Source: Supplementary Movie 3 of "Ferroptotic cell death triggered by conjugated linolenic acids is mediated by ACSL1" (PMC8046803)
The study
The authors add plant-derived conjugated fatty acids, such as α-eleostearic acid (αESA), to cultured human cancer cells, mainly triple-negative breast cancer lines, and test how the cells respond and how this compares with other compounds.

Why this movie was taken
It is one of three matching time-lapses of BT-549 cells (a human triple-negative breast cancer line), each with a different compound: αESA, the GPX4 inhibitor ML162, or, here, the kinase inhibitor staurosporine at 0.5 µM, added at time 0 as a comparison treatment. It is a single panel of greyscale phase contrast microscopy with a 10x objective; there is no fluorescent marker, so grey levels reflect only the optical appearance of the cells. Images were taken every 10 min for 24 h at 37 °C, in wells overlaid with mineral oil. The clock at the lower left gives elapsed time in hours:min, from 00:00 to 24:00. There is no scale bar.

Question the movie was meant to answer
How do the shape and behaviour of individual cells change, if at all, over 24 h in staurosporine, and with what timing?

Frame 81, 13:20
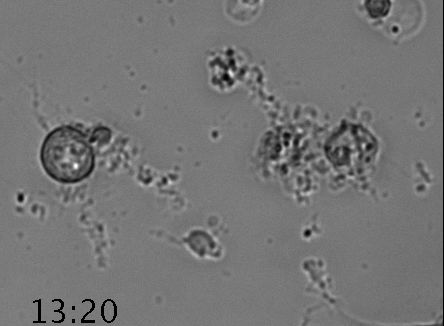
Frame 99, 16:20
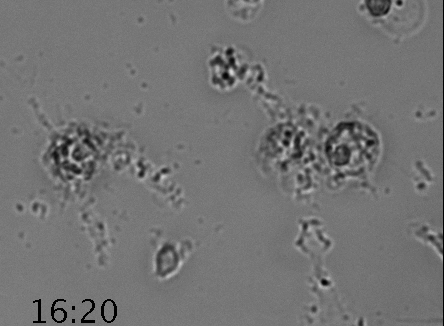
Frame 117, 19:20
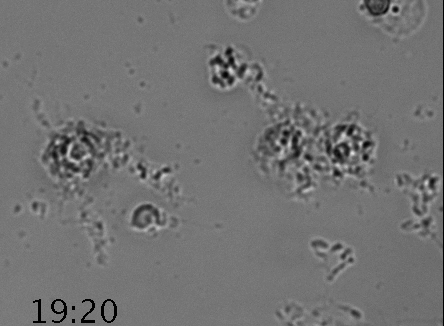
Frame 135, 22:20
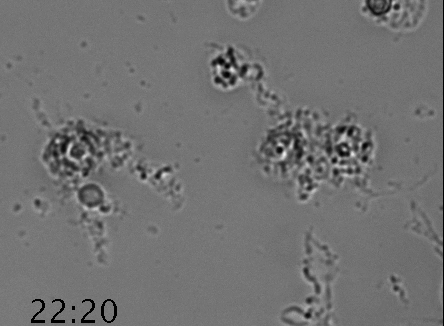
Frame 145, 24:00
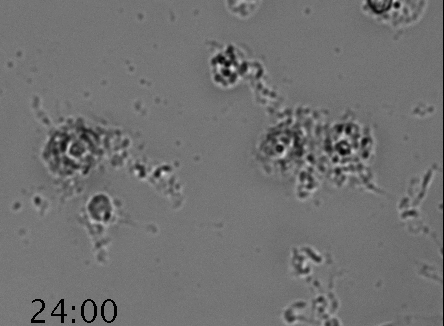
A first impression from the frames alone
A cell fragment starts a directed run toward a neighbour only after that neighbour has lysed. Seen: from 01:00 to about 14:00 the fragment changes shape and shifts back and forth around one area. The leftmost cell lyses between 14:20 and 14:40. From about 15:00 the fragment moves progressively toward that corpse, reaches it by about 21:20, skirts it and then moves along its residue trail. Known: dying cells can release nucleotides and other attractants that guide living cells. Inference: the fragment may be responding to lysis products, or following strands that the leftmost cell left on the dish. One event cannot separate guidance from coincidence. A thin fibre on the side facing that cell is already visible at about 07:50 to 13:20, so towing or track-following is a real alternative.

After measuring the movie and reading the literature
Crawling cell fragment ends beside a dead neighbour
One small self-propelled cell scrap creeps to a burst neighbour's remains, but it was already crawling before the burst, first moved away, and moved away from another cell that burst, so attraction by the dying cell is not supported.

What is missing comes first: one event, no attractant block, no induced lysis, no DNA or membrane label and no untreated movie. Cause cannot be shown here.

The fragment is real and it crawls. It is already separate and changing shape when staurosporine is added, is about 30 px wide, and is still active at 24:00, after 4 of 4 nearby whole cells have collapsed. Parts of off-view cells are also active then, so survival is not unique to it. Whether it lacks a nucleus is untested.

The left cell collapses by 14:30. From 15:20 to 21:30 the fragment's distance to that corpse falls from 157 to 48 px, along a net direction 4 degrees off the corpse. Static debris is stable to about 0.8 px, so this is not drift. The first reader saw the approach correctly.

The claim that it starts only after the lysis fails. The fragment was crawling at the same hourly pace before collapse and in the three hours after it (16.3 and 16.2 px); only from about 17:30 did it speed up (25.5 px). In the hour after collapse it moved away. Around 04:00 it had already approached the same cell, then intact, by hand-placed positions. The middle cell's lysis at 12:40, 122 px away, was followed by motion straight away from it for three hours. So 0 of 2 usable lyses drew the fragment within an hour, and 1 of 2 was approached later.

A soluble burst is a poor cause, because over this distance it should even out in minutes (established physics, scale inferred); a slow or debris-bound cue remains possible. Towing is unlikely, since threads are at the rear during the run. Visible debris under most of the route is sparse and no richer than under rotated copies of the path, so guidance by visible residue is not supported for the journey, though the fragment lingers beside the trail at the end.

Chance is favoured but not proved. Walks made from its own steps come this close to this corpse in 1.7% of runs and to any of four corpses in 3.4%; with slower early steps only, 0.2% and 0.3%. Those numbers go against me, but they are uncorrected for picking the event afterwards.

The other two movies show no comparable fragment in sampled frames, and the paper does not discuss it. Crawling by nucleus-free cytoplasm is known in amoebae. Crawling in a drug reported to stop locomotion of another tumour line is the modest remainder.

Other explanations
1. Soluble attractant from lysis (about 8%). For: direct late approach. Against: 0 of 2 lyses drew it in the first hour; the approach began about 1 h late and lasted 6 h, while small molecules should even out over tens of micrometres in minutes (established physics; scale inferred, no scale bar). A slow-release or debris-bound cue, or a delayed response, is not excluded.
2. Guidance by old footprint, fibres and debris (about 25%). For: after 21:30 it lingers by the residue trail; strands and debris feet lie near x=150-200, y=230. Against: visible static debris under the 15:20-20:20 path is sparse (0.008, against 0.70 on the trail) and no richer than under rotated copies of the path (30% of 57 rotations at least as high). Invisible matrix or membrane tracks cannot be tested in phase contrast.
3. Towing (about 4%). For: thin left-hand fibre, 07:50-13:20. Against: it is left behind during the detour; threads in the run are at the rear. A tether below contrast is not excluded.
4. Drift, focus or splice artefact (under 2%). Debris is stable to about 0.8 px against 109 px of motion; no repeated frames.

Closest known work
Nearest opened: PMC12341899 (passages read): 200 surgically enucleated Amoeba proteus cytoplasts crawl and were tested in chemotactic gradients. Same: nucleus-free cytoplasm crawls. Differs: amoeba, imposed gradient, about 34 min. Left as new: one tumour-line fragment crawling for 24 h in staurosporine.
PMC1978012 (opened, abstract passages): staurosporine suppresses locomotion of Walker carcinosarcoma cells at 0.1 µM. Same drug, different cells, opposite outcome to this fragment at 0.5 µM.
Not opened, abstracts only: PMC7500557 (nucleus reported dispensable for 1D/2D migration), PMC11473597 and PMC9786993 (retraction fibres and migrasomes), PMC4660609 and PMC8307140 (ATP from dying or lysed cells).
No paper showing a tumour-cell fragment homing to a lysed cell appeared in my nine searches; this is a limited search.

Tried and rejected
My first by-eye left corpse centre (74,167) was wrong; the measured one is (71,154), and distances were redone. The conclusion did not change, but the closest distance became 48, not 36 px. Mid-trail registration was unreliable (correlation often 0.2-0.6), so the lower trail was used. Segmentation before frame 75 confused debris with the fragment, so the upper and right lyses at about 09:40-10:20 could not be used as controls. Bottom and right-edge structures are mostly ends of off-view live cells; one reaches toward the right corpse at about 20:30-23:30, which leans against my reading, the other goes back and forth. Movie 2: a spindle cell enters and stays beside old corpses, but its history is off view. Movie 1: loose debris floats past at 19:50-20:10, not crawling.

